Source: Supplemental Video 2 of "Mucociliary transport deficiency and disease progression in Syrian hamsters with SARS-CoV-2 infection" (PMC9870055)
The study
The authors inoculate golden Syrian hamsters through the nose with SARS-CoV-2 (USA-WA1/2020) or vehicle (mock), and follow virus, tissue pathology and the mucociliary transport apparatus of the airways up to 7 days after infection.

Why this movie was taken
It is the representative recording of a trachea excised 4 days after SARS-CoV-2 infection; its companion, Video 1, shows a mock trachea. The ventral trachea was kept on medium-soaked gauze in a sealed dish and imaged through an acrylic window by micro-optical coherence tomography (μOCT). This is a label-free, greyscale, single-panel cross-section: brightness is reflected light, and no dye or marker is used. In this method, beating cilia appear as signal that changes over time at the epithelial surface, and reflective particles in mucus can be tracked to measure transport. The apical surface carries airway surface liquid, including a thin periciliary layer around the cilia. The recording is described as real time; there is no clock, scale bar or label in the frames, and the frame interval is not stated.

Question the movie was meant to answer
In a trachea 4 days after infection, is there ciliary beating and mucus movement, where, and how thick is the layer over the epithelium?

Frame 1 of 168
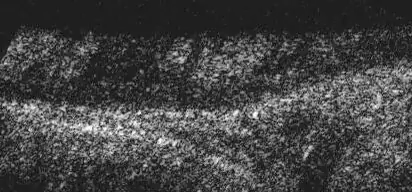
The hamster's tracheal lining is a self-cleaning surface: multiciliated cells beat within a thin periciliary layer and push along the mucus above it, carrying trapped particles toward the larynx, while secretory cells supply mucins and ion transport sets hydration. In other infected hamsters, tracheal cilia are almost completely lost at day 3 and only partly restored by day 6 [PMC9102945], so this trachea, excised on day 4, tests whether beating and transport persist and how much liquid sits over the cells.

The mucosa appears here as three layers under the dark air space. The dense, bright lower tissue is probably lamina propria. The weakly scattering band that follows its surface, and rises with it, is probably the epithelium: swine μOCT shows epithelium over lamina propria in this order [PMC3553101], and in the mock companion the flicker sits on the outer edge of a similar weak band. Above it lies an uneven liquid layer holding patchy, reflective clumps, probably mucus, perhaps with shed cells and debris, separated by a darker, more watery pocket.

Over the hollow this liquid is nearly twice as deep as the epithelial band, so it is far more than a cilium-high film, though residual medium could contribute. Beating and transport cannot be judged from one frame; they need changing signal at the epithelium's outer edge and displacement of the clumps.

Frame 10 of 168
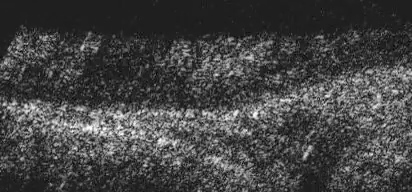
The mucus-like layer is not being carried along the epithelium over this short interval. The large reflective clump, its smaller neighbour and the gap between them keep their positions, whereas working mucociliary transport would be expected to shift them together in one direction.

The layer is not rigid, though. Its fine speckle rearranges from moment to moment on top of a pattern that partly persists, and the smaller clump brightens and dims in place, while the epithelial band and most of the tissue below stay steady. That contrast argues against whole-tissue movement and suggests that scatterers within the layer jostle locally, perhaps by thermal motion in soft gel or weak stirring from cilia.

The place to look for beating is the outer edge of the epithelial band, where liquid meets cells. No separate, faster-flickering fringe lies along it. Missing, shortened or stalled cilia could each explain this, as could beating too small to resolve; slow transport would need a longer stretch to detect.

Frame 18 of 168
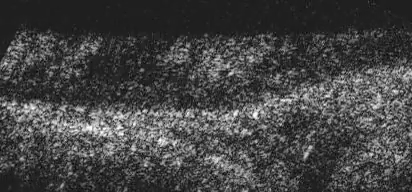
The surface layer remains stalled. The large clump, its smaller neighbour and the gap between them are still over the same stretch of epithelium, so this second interval strengthens the case against brisk transport. The clumps' edges and internal speckle change from moment to moment without a consistent direction, which still fits local jostling rather than flow.

The arrangement narrows the possible causes. Cilia normally drive mucus by engaging its underside with their tips, and here the large clump reaches down to about the outer edge of the epithelial band, so mucus seems to lie within or near reach of any cilia beneath it. Its stillness therefore points to weak or absent drive, or to a load too heavy to move, more than to a wide watery gap. The layer's upper boundary stays nearly level while the epithelium rises beneath it, as if fluid has pooled in a hollow; uncleared secretion, inflammatory exudate or residual medium could all contribute.

No distinct ciliary flicker lines the epithelium's outer edge, which leaves lost and stalled cilia equally possible.

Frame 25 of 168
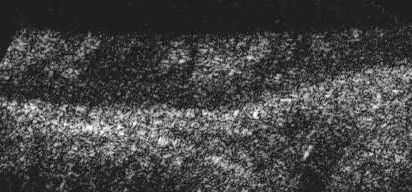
The mucus-like layer stays parked over the same epithelium for a third interval, with no net transport. The smaller clump brightens, dims and changes outline, but it returns to about the same place, and the narrow gap separating it from the large clump stays open.

That persistence says something about the material. Its fine speckle changes between moments, yet the clumps neither spread into the gap nor flow into the echo-poor pocket beside them. This fits a cohesive mucin gel whose scatterers jiggle within a network better than loose debris being stirred in watery fluid, although the interval may be too short for slow mixing to show.

No rhythmic flicker or swirling is evident along the outer edge of the epithelial band. Vigorous local beating therefore looks unlikely here, but weak beating in fluid with few scatterers could still go unseen.

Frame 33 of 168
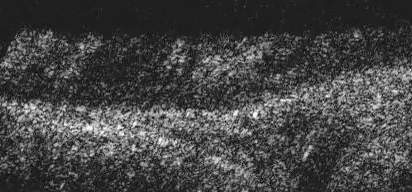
The mucus-like layer is still not being transported, and this interval gives a sharper test than the clump outlines did. Two brighter points inside the large clump, one near its middle and one toward its edge on the rising-epithelium side, dim and recover but stay in place relative to the fixed bright points at the top of the lamina propria. They behave like reflective particles trapped in mucus, which cilia-driven flow should carry along.

Their persistence also refines the picture of a jostling layer: the weaker speckle around them keeps changing, while these larger scatterers stay caged. A mucin network whose mesh holds larger particles but lets small ones fluctuate would probably do this, though noise contributes to the weaker flicker. The smaller clump's narrowing is within its usual fluctuation.

The outer edge of the epithelium still shows no rhythmic signal. Since the large clump lies almost on it, any remaining beating there is probably too weak, or too poorly coupled, to move the gel.

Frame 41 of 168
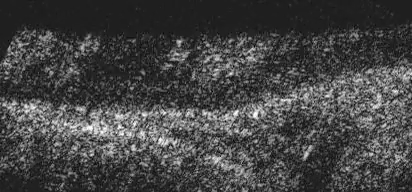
The mucus-like layer still goes nowhere, but its parts do not fluctuate equally. The smaller clump reshapes most: its lower end stretches into slanting streaks away from the large clump, then draws back toward a compact form and breaks up again, all over the same stretch of epithelium. Beside it, the large clump keeps its outline, and a bright point low in its middle dims and returns in place, which supports the idea of particles held in a gel.

The smaller clump is therefore probably looser or more weakly anchored, so thermal motion or faint stirring deforms it more; scatterers drifting through the imaged plane could look similar. Its changes show no clear rhythm, so they are not evidence of ciliary beating.

The tissue is not uniformly still either. In a column beneath the smaller clump, bright grains of the lamina propria appear and fade over some tens of frames, while the tissue beside it stays fixed. The column follows the slant of the image's depth axis, so light distorted by the restless material above is the likelier cause, although migrating cells in inflamed tissue could add to it.

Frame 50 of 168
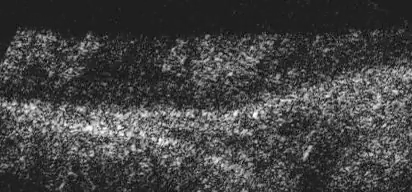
The mucus-like layer remains stalled, and a reflective point low in the middle of the large clump gives the clearest evidence so far. It stays visible and in place relative to the fixed bright points of the lamina propria, with no net travel and no obvious rocking. Surviving cilia that gripped the gel without clearing it might shake it to and fro, so this particle's stillness suggests that little ciliary force reaches the clump, although small or very fast oscillations could be missed.

The stall is not confined to this pair of clumps: the mucus-like mass at the opposite end from the rising epithelium also keeps its position. The smaller clump again shifts from compact to ragged and fainter without moving along the surface, and the tissue in the column beneath it keeps changing slowly, as before.

The epithelium's outer edge still shows no distinct ciliary flicker, so this interval supports failed transport without separating lost cilia from cilia that are stalled or uncoupled from the mucus.

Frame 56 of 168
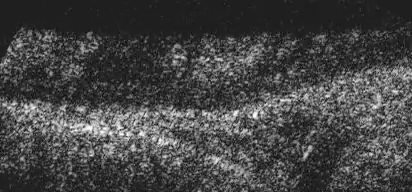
The mucus-like layer is still not being cleared: both clumps, the gap between them and the mass at the far end stay over the same epithelium. The smaller clump fades to a ragged patch and gathers into a compact bright spot again, within the range it has shown before.

The reflective point low in the large clump dips into the changing speckle in single frames, but its signal, taken over several frames together, remains at the same place, as does a brighter patch toward the rising-epithelium side. The gel therefore keeps its larger scatterers caged while finer ones around them fluctuate; a particle rotating slightly, or speckle overlying it, would make it flicker in this way.

Most of the lamina propria keeps its pattern while the layer's speckle reshuffles, apart from the slowly changing column beneath the smaller clump. The scatterers in the layer are thus probably mobile over short distances without being driven anywhere. No rhythmic ciliary signal emerges at the outer edge of the epithelium, and the epithelial band neither thins nor swells.

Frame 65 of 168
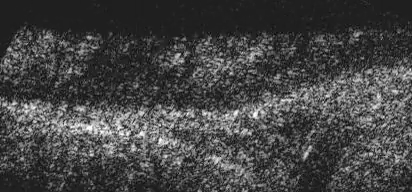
The mucus-like layer is still not transported: both clumps, the gap between them and the far mass stay over the same stretch of epithelium. The smaller clump brightens, fades and regathers, but within the layer it is the part that changes fastest. More than a third of the way through this real-time recording, there is no sign even of slow creep, whereas mucus on excised swine trachea imaged by this method moves at about 90 µm per second, roughly 5 mm per minute [PMC3553101].

The weakly scattering band between the clumps and the bright tissue behaves as tissue rather than fluid. Its faint speckle changes no more between frames than the lamina propria does, its thickness stays similar from the hollow to the rise, and the restless signal stops at its outer edge. It is therefore probably the epithelium itself, although a still layer of dilute gel is hard to exclude. The echo-poor pocket above it is the watery part of the layer. No band of stronger or rhythmic flicker lines the boundary between them, which modestly favours absent or very weak beating, although fast beats could be undersampled.

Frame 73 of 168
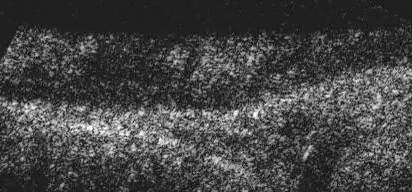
The mucus-like layer remains untransported: the two clumps, the gap between them and the far mass all hold station over the same epithelium, with only the usual reshuffling of their speckle.

The one possible novelty lies below the smaller clump, where a faint slanting wisp rises from the bright edge of the lamina propria and stays in about the same place for several frames. It sits in the deeper part of the weakly scattering band, so if that band is epithelium the wisp is inside or between cells, not at the ciliated surface. It could be an inflammatory cell passing through the epithelium or a strand of basement-membrane tissue, but it is barely stronger than the surrounding speckle. It also lies in the column of tissue whose pattern keeps turning over beneath the smaller clump, so a chance speckle shape is at least as likely.

It shows no repeating cycle, and nothing above it is displaced, so it is not evidence of surviving ciliary activity.

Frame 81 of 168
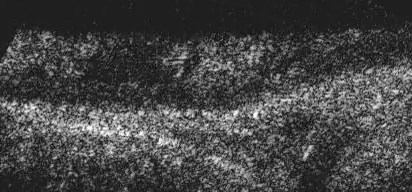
The mucus-like layer is still not transported, but the smaller clump remains its most mobile part. Within a few frames its texture goes from compact to slanting streaks, then a rounded patch, then nearly level streaks, all over the same stretch of epithelium and with the gap to the large clump still open. Material is therefore probably shifting or turning inside a loosely held piece of gel, through weak stirring or relaxation of mucin strands. Because μOCT builds each image line by line, movement during a scan can stretch speckle into streaks, so their angles need not be real mucus fibres.

The faint wisp below this clump disappears early and does not return in this interval, as expected of speckle or of something passing through the imaged plane. The tissue around its site goes on changing slowly. The outer edge of the epithelium shows no rhythmic signal, so the clump's agitation still cannot be traced to beating cilia.

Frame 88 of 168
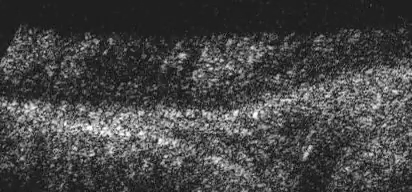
The mucus-like layer is still stalled just past the halfway point of the recording, and it is not visibly mixing either. The echo-poor pocket between the far mass and the smaller clump stays open, as does the gap beside the large clump. Advection by beating cilia would be expected to shift or blur these borders, so the layer probably holds patches of denser mucin that keep their places while their fine scatterers fluctuate. The smaller clump again passes from streaked to rounded, ragged and compact, although its upper part has become fainter than at the start.

A small cluster of brighter speckle gathers at the large clump's lower edge, facing the gap, and holds for the last few frames without travelling; it could be a trapped particle or a chance speckle pattern. The slow turnover of tissue signal is not limited to the column beneath the smaller clump: a second, weaker column beneath the far mass has become more changeable over recent intervals. Neither has a rhythm. No recurring flicker lines the outer edge of the epithelium, so there is still no sign of ciliary beating.

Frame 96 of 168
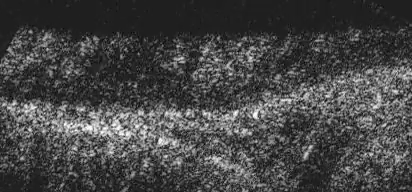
The mucus-like layer stays stalled, and its internal landmarks now support this better than its outline alone. Inside the large clump, brighter scatter near the middle and toward the rising-epithelium side keeps reappearing in about the same two places, close to where two points were noted around frame 33. If these are the same reflective particles, the gel has held them for more than sixty frames. Lasting differences in local mucin density could give the same pattern, but either way cilia are not carrying the material along.

The cluster at the clump's lower edge blends into the surrounding speckle while the edge itself stays put, so it was more likely a chance speckle pattern than a distinct particle. The smaller clump again changes from compact to diffuse and back without travelling. Beneath it and beneath the far mass, tissue signal still turns over slowly, while the lamina propria under the large clump and the rise stays fixed. The outer edge of the epithelium shows no recurring ciliary signal, so lost and stalled cilia remain equally possible.

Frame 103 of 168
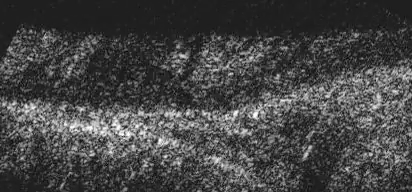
The mucus-like layer is still held in place, and a short slanting feature near the middle of the large clump supports this. It weakens and reappears at about the same spot through most of the interval, as a particle or dense mucin strand caged in gel would. It does not advance along the epithelium, although its faintness leaves some doubt about its identity.

The far mass also changes internally: slanting streaks come and go in its lower part, while the mass stays over the same cells. Local agitation is therefore not special to the smaller clump, though that clump still loses its pattern fastest. Fluctuation in several patches without a common direction fits thermal motion within a weak gel better than one surviving group of cilia stirring nearby, though scan distortion and speckle contribute.

No recurring ciliary flicker appears along the outer edge of the epithelium.

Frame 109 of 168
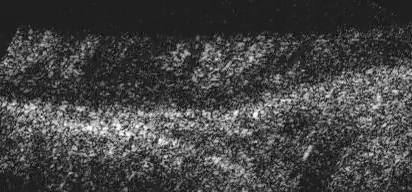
The mucus-like layer is still held over the same epithelium, and its large clump now shows the kind of internal change already seen in the smaller clump and far mass. Its texture passes from mottled to slanting streaks on the side facing the rising epithelium by the end of the interval, while its border with the gap stays put. The streaks appear only at the end and do not advance, so fine scatterers are probably rearranging within a gel that stays in place. It is tempting to read them as mucin strands under tension, but the gap and a fixed feature deep in the tissue slant the same way, so image geometry may set the angle.

The cleft between the clumps is darker by now than in the first half of the recording, although no wider. Scatterers have probably left it, by settling, diffusing away or joining the gel on either side.

The smaller clump's bright spot holds for the first few frames, then fades without travelling, leaving a diffuse patch that regathers. No recurring flicker appears along the epithelium's outer edge, so there is still no evidence that cilia drive these changes.

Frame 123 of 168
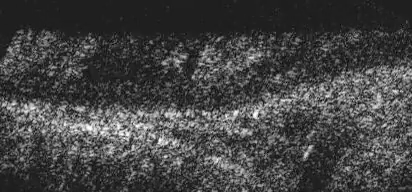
The mucus-like layer is still untransported: the large clump, the smaller clump, the gap between them and the far mass stay over the same epithelium. The slanting streaks in the large clump fade within a few frames without advancing. This favours transient speckle or local rearrangement over the stretched mucin strands I considered last time. The smaller clump passes through level streaks and a fainter patch before regathering in place.

The pocket between the far mass and the smaller clump looks especially empty in several of these frames, though averaged over the interval its signal has not changed. The faint, steady speckle beneath it marks the epithelial band rather than sediment in the fluid, and the sharp step between them is probably the true cell surface.

The slow turnover of tissue signal subsides in this interval, beneath the far mass almost completely and beneath the smaller clump in part. The overlying smaller clump is also less agitated than at the start, which supports the idea that moving material above distorts the light reaching the tissue. The cell surface still shows no recurring flicker that would reveal beating cilia.

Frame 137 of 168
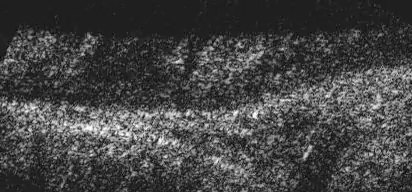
The mucus-like layer is still not transported, and one internal landmark now extends that evidence. The brighter patch in the large clump, on the side facing the rising epithelium, stays recognisable throughout, close to where scatter was noted around frames 33 and 96. It changes from rounded to slanting and back without advancing over the fixed points of the lamina propria. A locally dense region of mucin, with scatterers rearranging inside it, would explain this better than a single rigid particle, since the shape varies while the place does not.

The smaller clump fades, regathers and breaks into streaks, but its upper part remains fainter than in the opening frames. The pocket beside it keeps its low, unstructured signal above the steadier epithelial band, so the boundary between liquid and cells is unchanged.

No recurring signal appears along that boundary, so ciliary beating remains undetected, and its absence cannot be assigned to lost rather than stalled cilia.

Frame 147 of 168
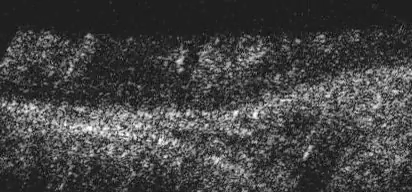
The mucus-like layer is still not transported, and the gap between the two clumps gives the most useful evidence here. It shows as a dark, sharp slanting cleft, darker than in the first half of the recording, while its two sides stay over the same cells. It is probably a weakly scattering, watery pocket or a split in the mucin gel rather than a shadow, because the tissue beneath it is not dimmed. Vigorous ciliary stirring would be expected to blur such a boundary. Since its width has not grown, the clumps are not separating; the cleft has more likely lost scatterers than opened.

The smaller clump keeps a compact bright core through most of these frames, so its loose behaviour is intermittent. The large clump's patch facing the rising epithelium spreads and regathers in place, as a denser region of gel could. No recurring signal lines the outer edge of the epithelium, so ciliary beating remains undetected.

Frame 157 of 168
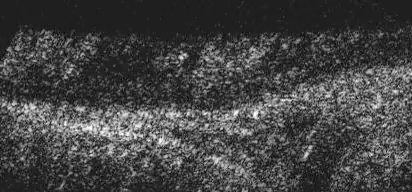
The mucus-like layer remains untransported, and its depth is steady too: its upper boundary stays level and the epithelial band beneath keeps its contour, so the pool over the hollow neither visibly drains nor thickens. That is expected over a short real-time recording, since absorption or secretion by the epithelium would probably alter depth more slowly. It therefore does not show whether ion transport still regulates this fluid.

The dark cleft between the clumps stays open without widening, which supports a lasting weakly scattering pocket rather than a gel that is tearing apart. The smaller clump passes from an upright streak to a fainter patch and then a compact bright spot, all in place. Short curved streaks appear low in the large clump, near the cleft, and have faded by the end without travelling, so they do not trace flow.

The outer edge of the epithelium shows no recurring signal; ciliary beating stays undetected rather than proven absent.

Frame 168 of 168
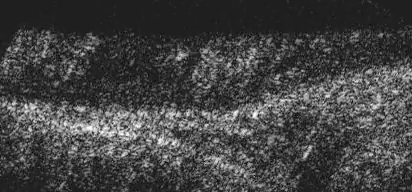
The mucus-like layer ends the recording as it began, uncleared: the large clump, the smaller clump, the cleft between them and the far mass stay over the same epithelium. The smaller clump has changed slowly, though. It regathers once more, but its upper part is clearly fainter than at the start, as if scatterers there had settled, dispersed or left the imaged plane. Curved streaks return low in the large clump beside the cleft; a locally dense patch of gel with fluctuating scatterers could produce this, as could speckle.

For this stretch of infected trachea, the movie shows no detectable transport and no recognisable ciliary beating along the epithelium's outer edge. The mock companion differs: a thin, fast-flickering band covers most of its epithelium, and signal at 0.15–0.34 cycles per frame recurs across it and the tissue below. The liquid here is nearly twice as deep as the epithelial band over the hollow and about half as deep, or less, over the upper part of the rise. Loss or shortening of cilia by infection is a plausible cause, with the load of deep mucus probably adding to it. Distinguishing these needs ciliary histology, since excision and residual medium could also contribute.

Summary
In a healthy trachea, multiciliated cells beat within a shallow periciliary layer and carry mucus toward the larynx, while secretion and ion transport set fluid depth. In this trachea, four days after infection, the surface layer stayed where it was from frame 1 to 168. A level pool of liquid, deepest over a hollow and thinner over the rise, held patchy, probably mucin-rich clumps. Beneath it a steady, weakly scattering band of fairly even thickness, probably the epithelium, lay on bright lamina propria. The large clump, smaller clump, gap and far mass kept their places, and brighter patches inside the large clump stayed put for the whole recording. Fine scatterers rearranged around them: the smaller clump became streaked around frames 41 and 81 and regathered, and slanting streaks crossed the large clump around frame 109, then faded. Slow changes ran alongside. The smaller clump's upper part grew fainter, the gap darkened from about frame 100 without widening, and tissue signal beneath the smaller clump and far mass turned over slowly until it subsided after about frame 110. Together these suggest local agitation within a held gel, with no clearance.

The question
The movie answers it partly. Transport is the clearest part: the clumps and internal landmarks show no net displacement, so this stretch has no detectable mucus movement. Ciliary beating was not recognised along the epithelium's outer edge. Signal recurring at 0.15–0.34 cycles per frame occupied about 1% of the area here, against about a quarter in the mock companion, where a thin, fast-flickering band also covers most of the epithelium. Beating is not excluded, because sampling rate, shortened cilia or the restless mucus above could hide it. Thickness is answered only relatively: the liquid is nearly twice the depth of the epithelial band over the hollow, about half or less over the upper part of the rise, and about three times as deep as the mock's moving layer if both movies share a scale. One trachea of each kind cannot establish that infection is the cause, and residual medium may add depth.

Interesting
1. The layer's fine speckle reshuffles while its patches and most tissue persist. This could reflect thermal motion in a weak mucin gel. I am fairly confident of the contrast, since the frame-to-frame change exceeds that of the tissue, but not of the cause. Speckle decorrelation or particle-tracking microrheology, with fixed and mock tracheas as controls, would test it.

2. The large clump reaches down to about the outer edge of the epithelial band, so mucus probably lies close to any surviving cilia yet does not move. This favours lost or weak cilia, or an excessive load, over a wide watery gap that keeps cilia from the mucus. In other infected hamsters, tracheal cilia are nearly all lost at day 3 and partly back by day 6 [PMC9102945]. The identity of the band rests on its steadiness, even thickness and likeness to the mock; a still gel layer is possible. Ciliary histology at the same site, and re-imaging after removing excess fluid, would test both.

3. Columns of tissue beneath the smaller clump and far mass change over tens of frames, while neighbouring tissue is fixed. Their tilt follows the depth axis, so moving material above probably distorts the light, but migrating inflammatory cells could contribute. The change is clear, its cause uncertain. Imaging the same site after rinsing off the mucus would separate these.

